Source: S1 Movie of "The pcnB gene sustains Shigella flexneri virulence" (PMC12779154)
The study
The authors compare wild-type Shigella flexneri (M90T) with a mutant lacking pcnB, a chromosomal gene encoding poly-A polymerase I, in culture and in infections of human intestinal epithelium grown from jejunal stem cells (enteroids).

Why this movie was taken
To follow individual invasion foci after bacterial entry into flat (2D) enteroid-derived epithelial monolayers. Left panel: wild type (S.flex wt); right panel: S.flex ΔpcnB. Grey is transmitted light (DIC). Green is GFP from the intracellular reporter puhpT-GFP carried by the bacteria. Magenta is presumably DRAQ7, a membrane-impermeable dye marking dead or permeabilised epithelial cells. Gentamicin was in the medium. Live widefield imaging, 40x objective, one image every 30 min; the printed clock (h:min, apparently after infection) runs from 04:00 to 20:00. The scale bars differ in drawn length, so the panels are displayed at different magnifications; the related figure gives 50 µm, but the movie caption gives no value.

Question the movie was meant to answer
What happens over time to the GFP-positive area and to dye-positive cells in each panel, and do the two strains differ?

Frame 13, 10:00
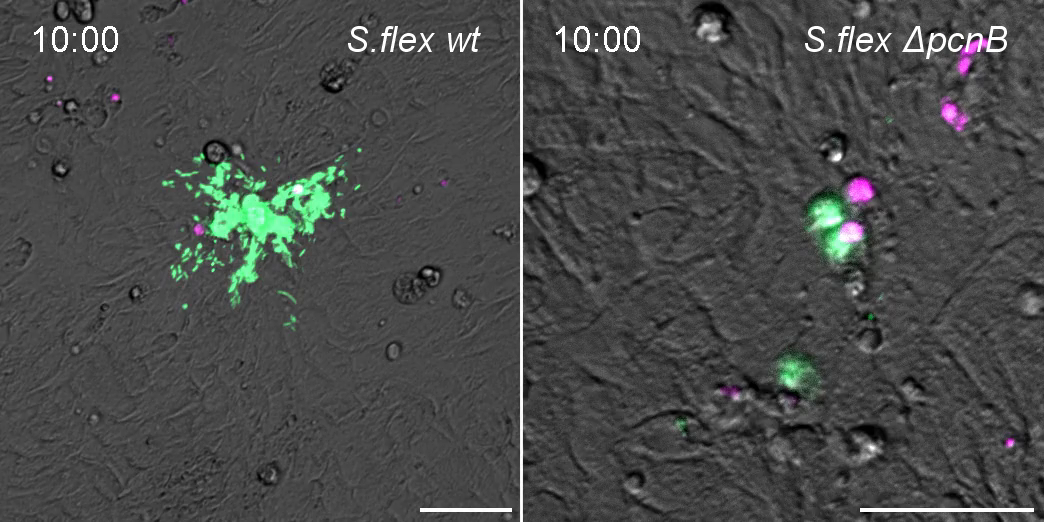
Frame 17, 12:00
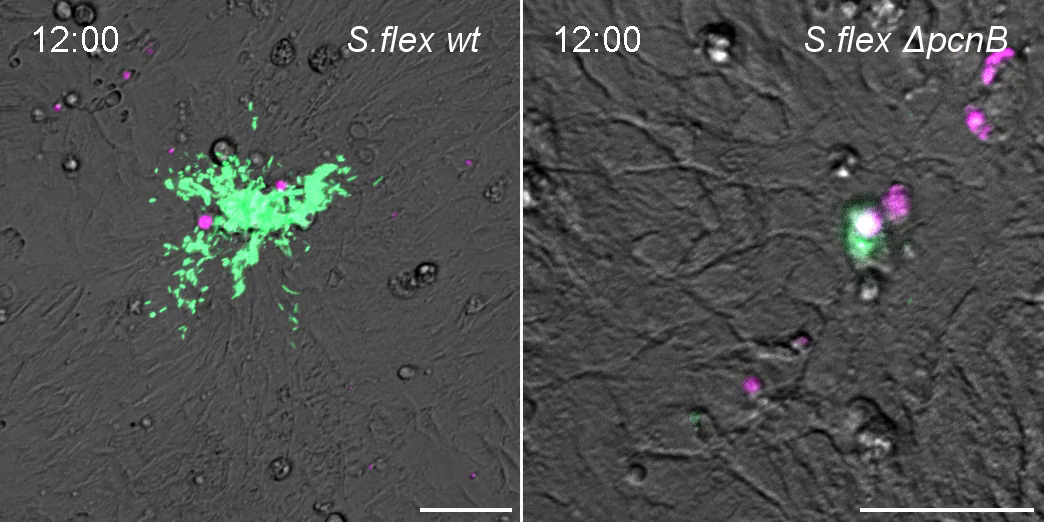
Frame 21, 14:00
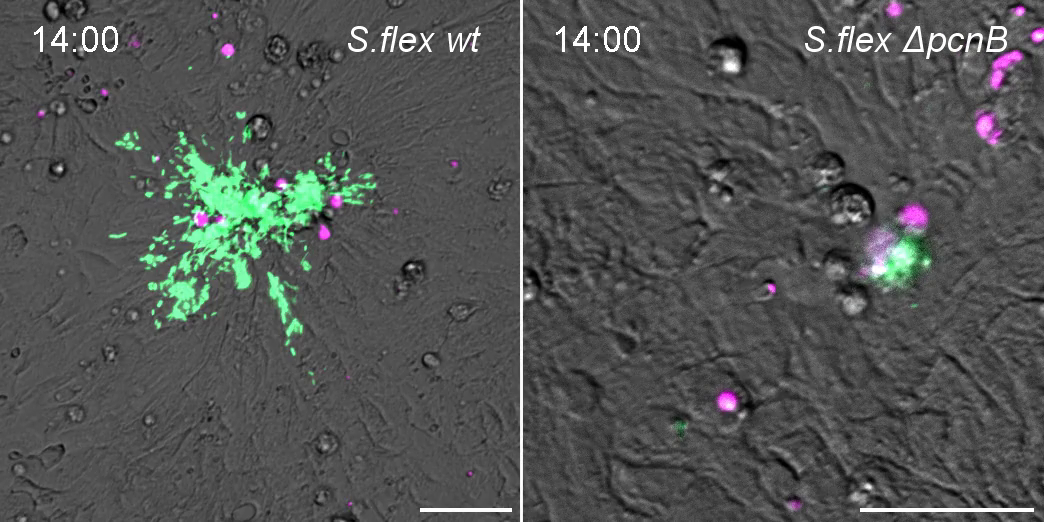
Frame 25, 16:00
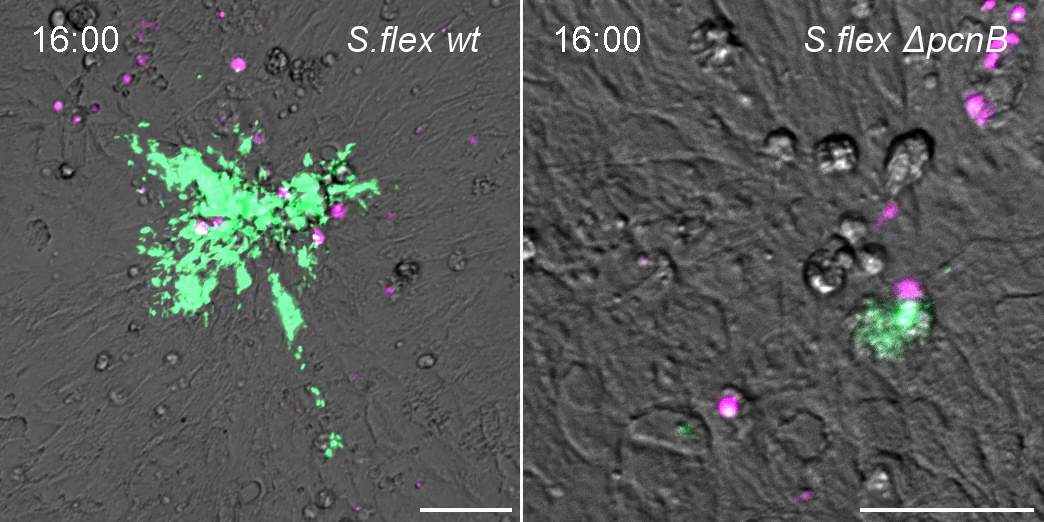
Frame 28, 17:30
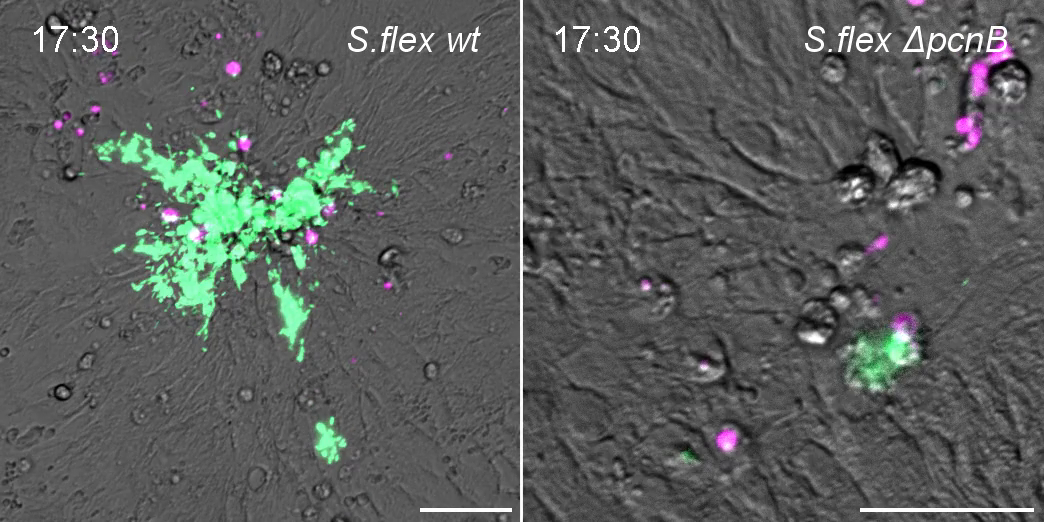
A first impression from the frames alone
Epithelium beyond the wild-type front is drawn into radial streaks pointing at the focus, before the column fills along the same direction. Seen: the DIC texture is irregular and cobbled at 04:00-05:00. Straight streaks converge on the focus faintly from about 09:00 and clearly by 11:00-12:00, while that sector still has only a few rods. The long column later runs parallel to them. Known: inflammasome activation in enteroid layers can make neighbouring epithelium contract toward an infected site. Inference: the focus may pull on surrounding cells over many cell lengths, and the elongated cells may then channel bacterial spread. The notes explain neither the long-range pull nor its possible use by the bacteria. Focus changes early in the movie limit the baseline.

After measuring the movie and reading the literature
Gut lining draws in around one Shigella focus
In one filmed patch of wild-type Shigella in a flat layer of human gut cells, the bacteria-free cells around it line up like spokes and creep towards it for about ten hours, but nothing shows that the bacteria use these spokes as tracks.

Shigella moves from cell to cell inside the epithelium. The first reader noticed that around the wild-type focus even bacteria-free cells seem drawn into streaks aimed at the focus. I asked whether the streaks are real, whether tissue moves inward, and whether bacteria follow them. All live evidence is one wild-type focus; there is no uninfected field, and no force or inflammasome readout, so cause is untested.

The streaks are real. With bacteria masked and DIC bias removed, radial order was about zero at first, 0.08 at 09:00 and about 0.16 by 13:00. The centre of the pattern was elsewhere in 5 of 5 early frames sampled and at the focus in 9 of 9 from 09:00. The reader's sector led, rising to about 0.3; the upper sector showed no lasting rise.

The tissue also moves. The matching method recovered a synthetic contraction. Over the whole field, flow was inward in 8 of 12 early intervals (chance-like) and 20 of 20 from 10:00 (18 of 20 under a stricter cut). Speed did not grow with distance, which argues against zoom. Nearer the focus convergence was already present between 07:00 and 10:00. It was uneven: 13:00-16:00 is not significant under the strict cut. The pace was about 0.7-2.8 µm/h. The one ΔpcnB focus showed none in 5 of 5 windows, although a 1% contraction was detectable, whereas the size-matched wild-type crop showed it in 4 of 5.

Inner convergence and order came slightly before the first dye-positive cell nearby, but a rounded cell was already at the edge. Pull by dying cells, gap closure and active migration of neighbours all remain open.

Channelling is not supported. Texture in the column's future path was not consistently aligned, and local texture did not predict front direction (p=0.68), in a weak test. The column partly formed from separate patches that joined.

The paper plots GFP measures and I found no mention of neighbour movement. In Fig 6D, one of two fixed wild-type foci has nuclei apparently pointing inward; the other does not. In kind this is known: in Listeria-infected monolayers uninfected neighbours migrate to the focus (PMC9257086), and the same laboratory has a paper on contractions of gut epithelial layers that I could not open. What is left is a sustained version around one expanding Shigella focus in human enteroid cells. Order and flow around many foci and uninfected fields, with myosin II inhibition, would settle it.

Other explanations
1. Focus, DIC or zoom artefact: for, early focal planes vary and DIC has a fixed direction near 140 deg. Against, bias was subtracted, the best centre becomes the focus, independent flow converges, and inward speed does not grow with radius. About 5%.
2. Pre-existing fan of elongated cells: for, order of 0.12-0.26 in the 45-75 deg sector in frames 1-3. Against, the 75-125 deg sector starts near zero and rises about fivefold. About 8% as the main cause.
3. General monolayer remodelling over 16 h: for, no uninfected field, debris increases everywhere. Against, no convergence in the ΔpcnB field although the size-matched WT crop shows it. About 10%; n=1 each.
4. Streaks channel bacteria (the reader's second inference): for, the column is radial (axis 72 against radial 72 deg) and the sector is streaked before it fills. Against, texture in the future column path was not consistently aligned beforehand (segment 360-420 at 90-160 deg, low coherence; 420-490 mostly 110-150 deg), and over 515 newly filled patches local texture did not predict advance direction once the radial trend was removed (0.020 against null 0.034, SD 0.028, p=0.68). Weak test: front direction was noisy (front-radial agreement 0.08). The column also grew partly from separate patches that later joined. 10%, unproven.

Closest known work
Nearest opened: PMC9257086, Listeria in MDCK monolayers; reports, citing Bastounis et al., that uninfected surrounders migrate in a coordinated way towards the focus from about 16 h and squeeze infected cells into mounds by about 24 h. Same: inward movement of uninfected neighbours around an intracellular focus over hours. Left as new: Shigella, primary human enteroid cells, earlier onset (07:00-10:00 near the focus), focus keeps expanding; seen in one focus.
PMC8072224 (Samperio Ventayol 2021; could not be opened; title seen in reference lists): prompt contractions of intestinal epithelial layers after NAIP/NLRC4 detection, same laboratory. By title the same kind of event; details and any Shigella data unchecked, so it could remove the remaining novelty.
PMC12239579 (passages opened): same group, same Shigella enteroid assay; OspC3 and IcsA let Shigella outrun cell death. Passages found do not describe neighbour movement; its movies and figures were not viewed.
PMC8478414 (abstract only): radial alignment of confined fibroblasts depends on contractility; no infection.

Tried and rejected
Front advance against local texture: no association (p=0.68), weak test. Texture in the column path before filling: not consistently aligned. Whole-field convergence before 10:00: not resolved, though the inner field shows it. Strict match cut: 19-25 window not significant. Upper sector: no lasting rise in order. Kymographs: one debris pair moved inward about 185 to 140 px, suggestive only. Debris linking: median radial speed 0 in all later windows, but dominated by label pixels and static debris, so not used. One PIV rerun gave no output, replaced by checks. Order without DIC correction gave a false baseline near the focus (0.11 in frame 1).

